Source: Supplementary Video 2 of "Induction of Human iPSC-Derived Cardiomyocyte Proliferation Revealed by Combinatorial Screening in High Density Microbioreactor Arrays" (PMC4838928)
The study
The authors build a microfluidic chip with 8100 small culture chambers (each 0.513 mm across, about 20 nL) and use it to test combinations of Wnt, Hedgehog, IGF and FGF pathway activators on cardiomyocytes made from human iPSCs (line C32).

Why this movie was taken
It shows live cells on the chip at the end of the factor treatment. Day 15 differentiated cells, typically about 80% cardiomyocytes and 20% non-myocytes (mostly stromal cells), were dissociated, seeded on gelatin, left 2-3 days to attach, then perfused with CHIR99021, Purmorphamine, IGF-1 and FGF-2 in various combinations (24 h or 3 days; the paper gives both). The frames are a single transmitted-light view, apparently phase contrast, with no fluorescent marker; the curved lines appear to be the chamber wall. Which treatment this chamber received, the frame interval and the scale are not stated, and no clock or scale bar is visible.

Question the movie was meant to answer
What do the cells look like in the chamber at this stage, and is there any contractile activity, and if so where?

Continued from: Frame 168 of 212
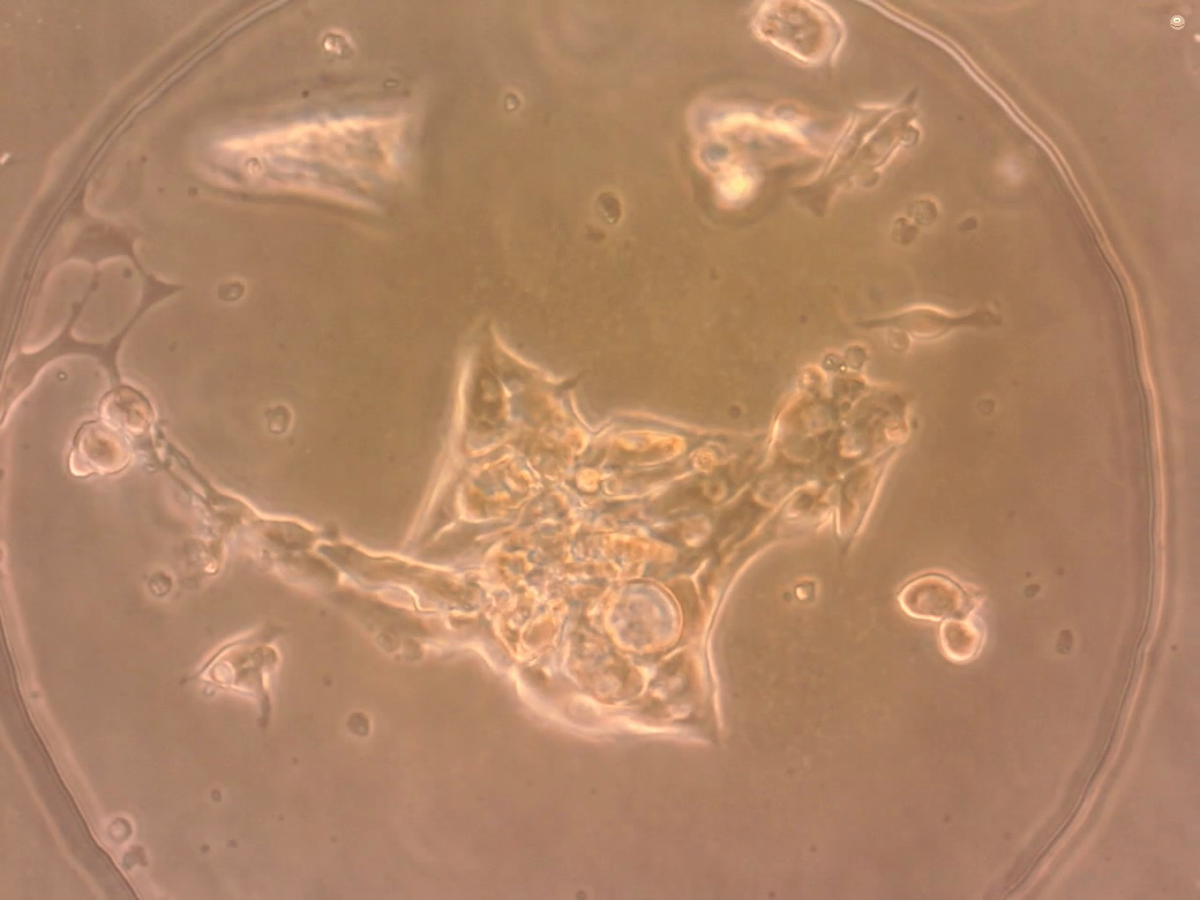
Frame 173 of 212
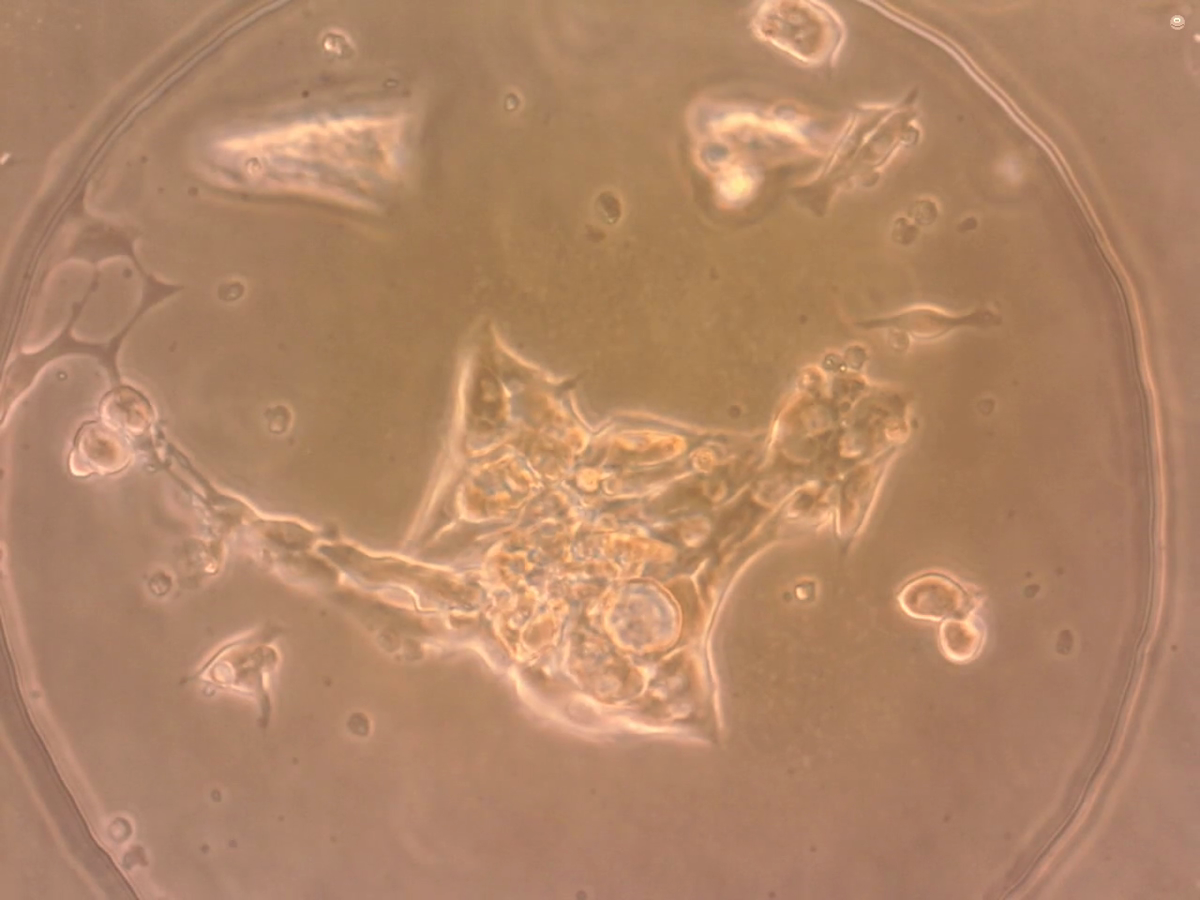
The island goes on shortening and reaches essentially full contraction by frame 173, up from about 77 percent at frame 168. The rounded cell under the large round body keeps its position because it is being held in the contracted state along with its neighbours. The lower pointed corner moves by only about a third of a micrometre, while the concave edge beside it has been drawn in by nearly a micrometre; the corner's adhesion carries the load and the free edge between anchors bends.

Contraction is slower now than at onset, as expected when sarcomeres shorten against rising resistance from adhesions, the cord and passive cells. Cells under the upper concave edge are swinging back up from their first downward movement, now for the third time, so this inequality belongs to the island and was not an accident of one beat. The wedge-shaped group and the small branched cell below the cord stay extended.

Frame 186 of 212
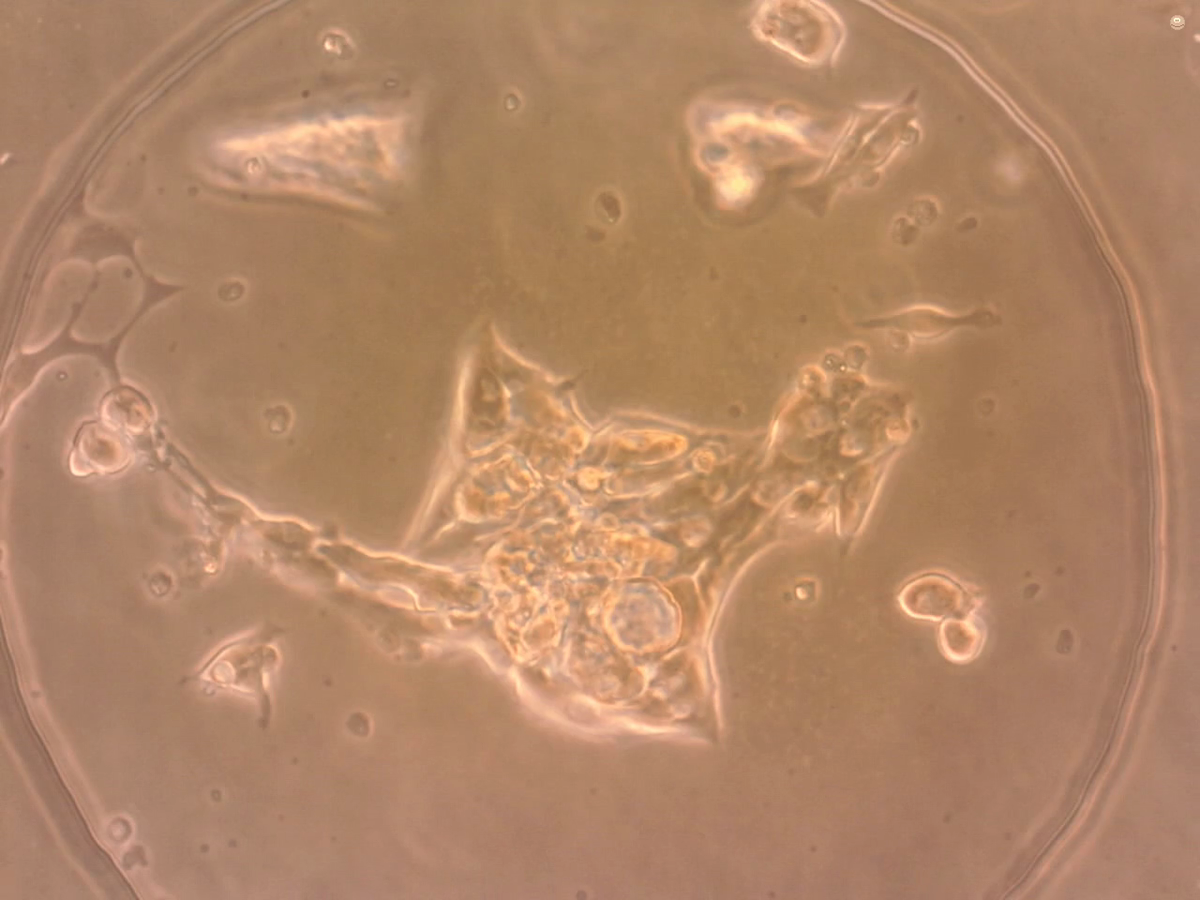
The island holds its third contraction and starts to relax. Shortening peaks near frames 176 to 179, remains above 90 percent through frame 185 and drops to about three quarters at frame 186. The contraction is held a little longer than in the second beat, so beat duration varies even though the onsets are evenly spaced. The cord, its terminal rounded cells and the side cluster stay drawn toward the middle while the island holds. Earlier apparent movements of the rounded cell under the large round body belong to this shared motion; the jump at frame 181 is an encoding refresh.

The wedge-shaped group begins its third contraction at about frames 183 to 184 and has made three quarters of it by frame 186. Its starts are now about 98 and then 80 frames apart, while those of the island are 69 and 69. It is slower and less regular, and it falls at a new phase of the island's beat. The two clearly keep separate time.

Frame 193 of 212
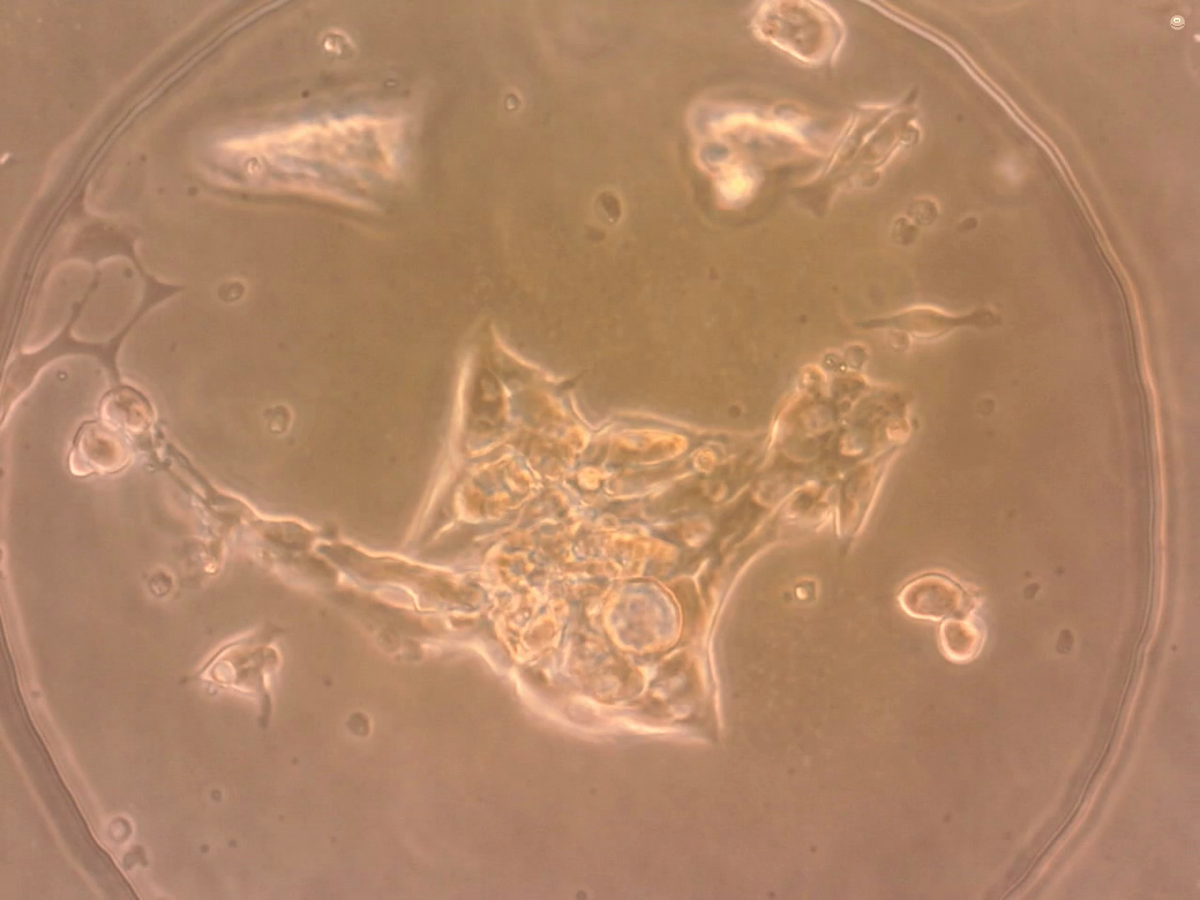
The island relaxes while both separate groups contract. Its shortening falls from about 75 to 43 percent of the peak between frames 186 and 193, and its edges, interior cells and cord root move outward together. The cells are therefore in the relaxation phase rather than at rest; calcium is probably being cleared and cross-bridges are letting go.

The wedge-shaped group reaches full contraction by about frame 189 and holds it. The small branched cell below the cord twitches for the third time, starting near frame 189 and peaking at about frame 193, with the same inward movement of its lower side. Its starts are about 77 and 67 frames apart. These contractions now nearly coincide, yet they were about 40 frames apart in their first cycle and about 18 in their second. The overlap is thus chance convergence of independent rhythms, probably without an electrical link. Since all share the same medium and factors, cell-to-cell contact looks like what decides who beats together.

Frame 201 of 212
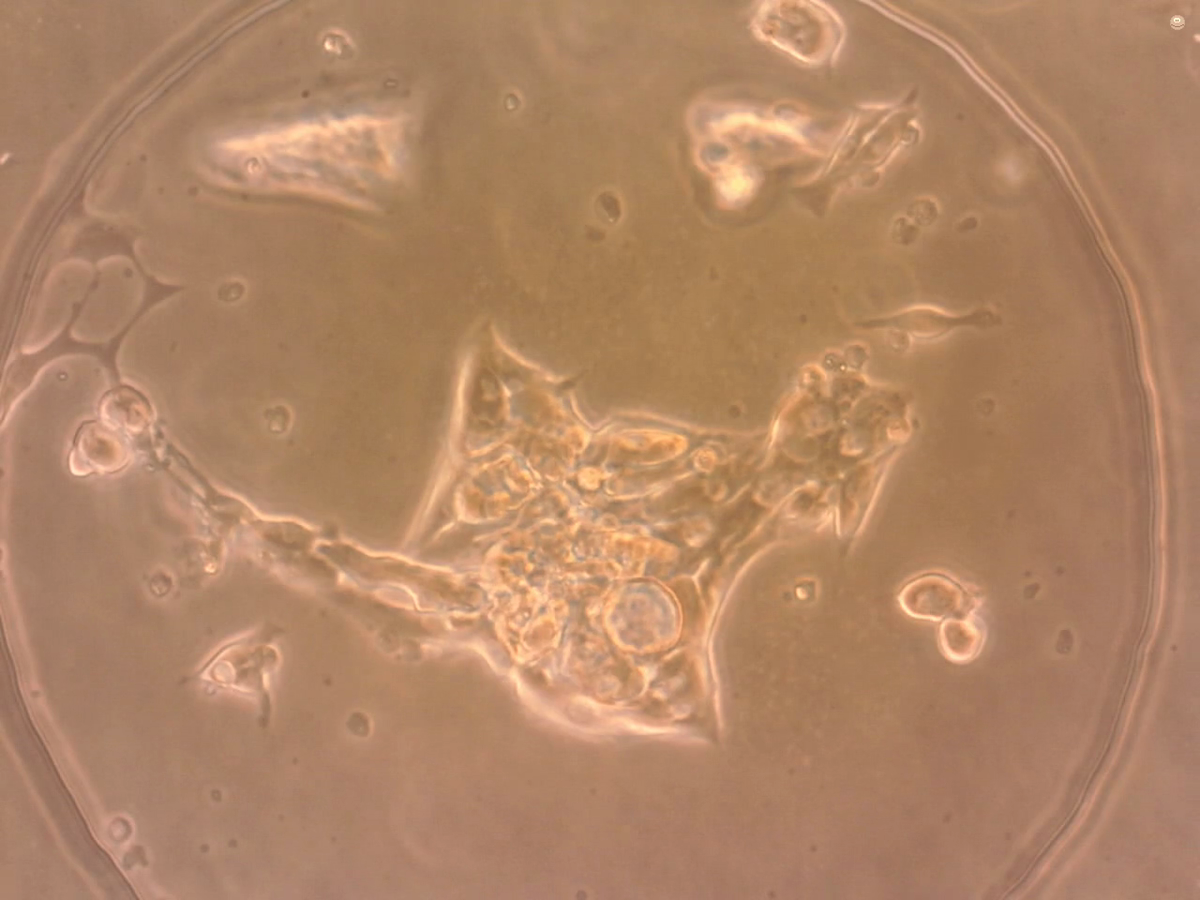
The island relaxes slowly toward rest, from about 43 to 27 percent of its peak shortening. No new beat starts, and none is expected: three onsets about 69 frames apart put the next one near frame 235, after the movie ends. The faint changes around the large round body from frame 197 are part of the outward return. They carry no inward pull.

The small branched cell below the cord gives back about half of its twitch between frames 193 and 201. The wedge-shaped group releases only slightly, keeping nearly 90 percent of its shortening, so it again holds its contraction much longer than the small cell does. Different twitch lengths side by side may reflect different action potential durations, loads or maturity among the cardiomyocytes; without calcium or voltage recordings I can't choose. The cord and its rounded cells return with the island, as a passive tether should.

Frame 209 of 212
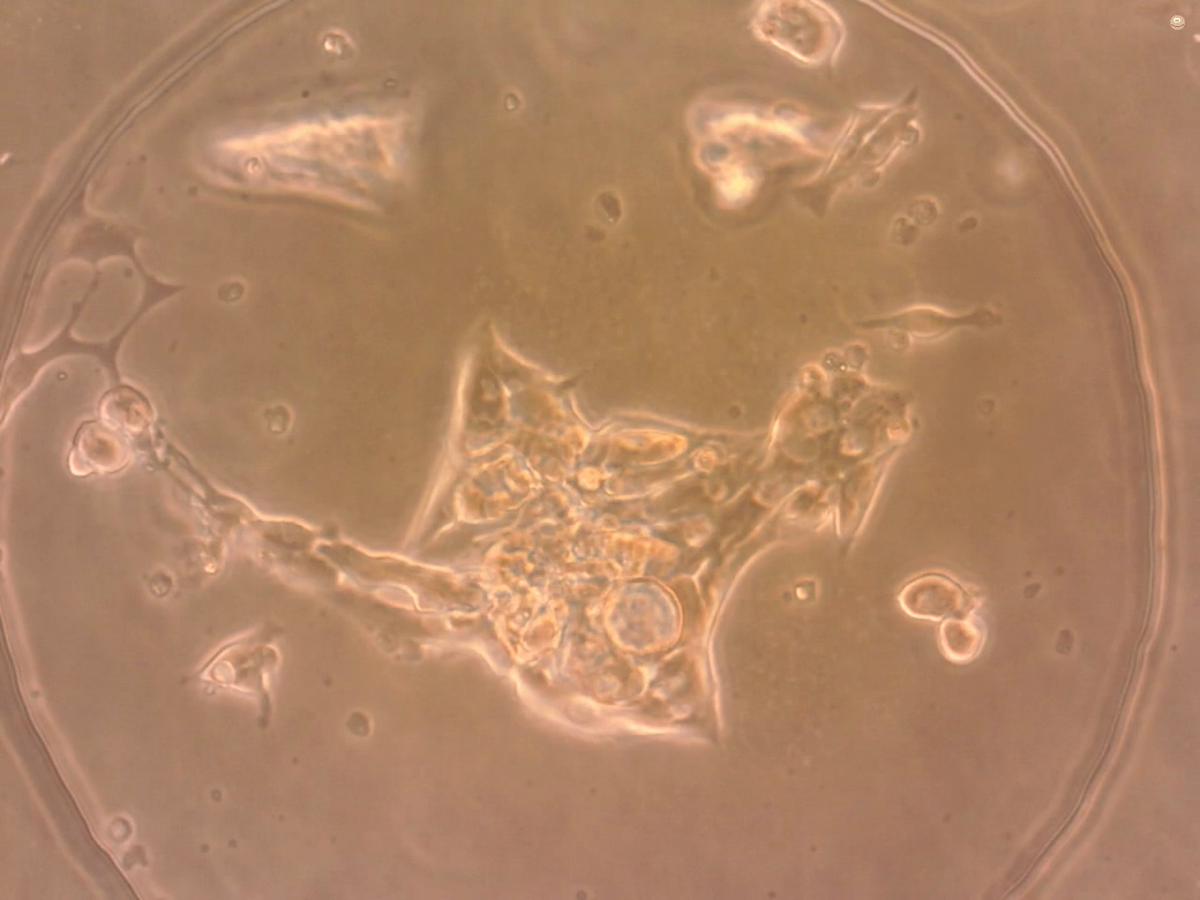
The island is in the last, slow part of relaxation, losing only a few more percent of its shortening and ending near a fifth of the peak at frame 209. Its upper corner, left edge and elongated cells come almost to rest, and any broadening of the rounded cell under the large round body is within this slow return. It has recovered a little less than at the same delay after its first two beats, which could be slower release or slight drift.

The wedge-shaped group lengthens from nearly 90 to about 60 percent of its contraction, and the small branched cell below the cord approaches its resting shape. Three groups have now each contracted three times. The island's beat is shared by its many cells and by the attached cord and side cluster, whereas the other two contract alone. The paired rounded cells beyond the island and the thin cells attached to the wall show no independent twitch; the latter are pulled slightly toward the island at each beat through the rounded cells at the cord's end.

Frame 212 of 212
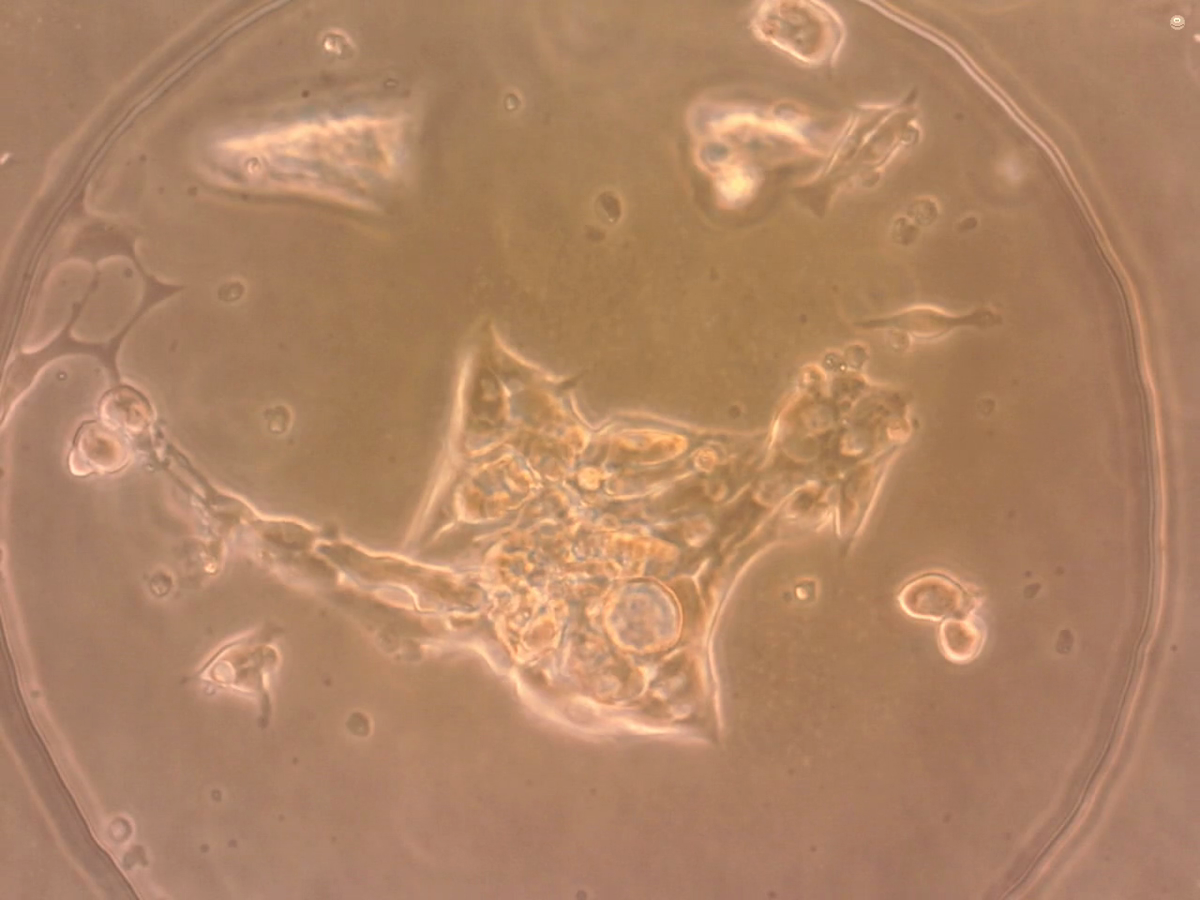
The island shows no visible change over the last three frames and ends late in relaxation, with about a fifth of its shortening still to recover. The corners and edges hold still and the rounded cell beneath the large round body stays with them. Only the wedge-shaped group is still moving appreciably: it lengthens from about 60 to just under half of its contraction.

The movie stops before the island's fourth beat would be due, at about frame 235 if the 69-frame interval continued. Quiet here is diastole between regular beats, not loss of activity. Three complete contractions with matching geometry show that these replated cardiomyocytes still depolarise, couple and shorten. Which signalling factors they received is not known, so their rate and strength cannot be credited to any treatment.

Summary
Human iPSC-derived cardiomyocytes and stromal cells, replated on gelatin, form one thick island with a side cluster, a multicellular cord and scattered small groups. The island beats as a unit. Its cells shorten toward the middle from about frames 28, 97 and 166, peak near 38, 108 and 177, and then relax more slowly. The three contractions have nearly the same geometry and their onsets are 69 frames apart. In cardiomyocytes generally, depolarisation lets calcium in, sarcoplasmic reticulum release amplifies it and sarcomeres shorten, while gap junctions spread the impulse.

The fastest cells move about a micrometre, if the wall line marks the 0.513 mm chamber; the adherent corners move about a third of that. The cord, the rounded cells at its end and the side cluster are pulled in at each beat. A separate wedge-shaped group contracts from about frames 6, 104 and 184, and a small branched cell or pair below the cord from about 45, 122 and 189.

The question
The movie answers it. The cells form a compact, adherent island with attachments and isolated groups, and much of the floor is bare (frame 1). They are contractile. Activity is strongest across the whole island (compare frames 24 and 38, 92 and 107, 160 and 176), with independent contractions in the wedge-shaped group (frames 5 and 13) and the small branched cell (43 and 49). The paired rounded cells beyond the island do not visibly beat.

The rate in real time is unknown because the frame interval is not given. At 30 frames per second the island would beat about 26 times a minute, within the 12 to 66 recorded from single human iPSC-derived cardiomyocytes (PMC3984432). Cell identities rest on shape and motion alone, small jumps at frames 72, 91, 144 and 181 are encoding refreshes, and nothing links the activity to a treatment.

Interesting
First, one chamber holds at least three rhythms: 69 and 69 frames in the island, about 98 and 80 in the wedge-shaped group, and about 77 and 67 in the small branched cell. Their order changes from beat to beat, so they are not locked together although they share the medium. Missing contact probably explains it; independently beating rat cardiomyocytes synchronised after touching (PMC517946). I am confident of the separate timing, less so of the cause. Calcium or voltage imaging with connexin 43 staining would test it. A rounded cell by the wall, changing near frames 28 and 144, may be a fourth, slower one.

Second, the island does not pull evenly. Cells under its upper concave edge are drawn down at each onset and then swing back up, in all three beats. Sequential activation, or strong cells stretching weaker neighbours, could do this. The motion repeats clearly, but its cause is a guess. Fast voltage imaging and troponin T staining would separate the two.

Third, attached parts seem to be towed. The cord moves most at its root and less farther out, and the large round body is carried about as little as a vacuole or swollen cell would be if it did not contract. The displacement is clear, the passivity likely. The side cluster could instead beat with the island. Cutting the cord and the bridge to the side cluster during traction force microscopy would show which parts still move; a membrane dye would identify the round body.

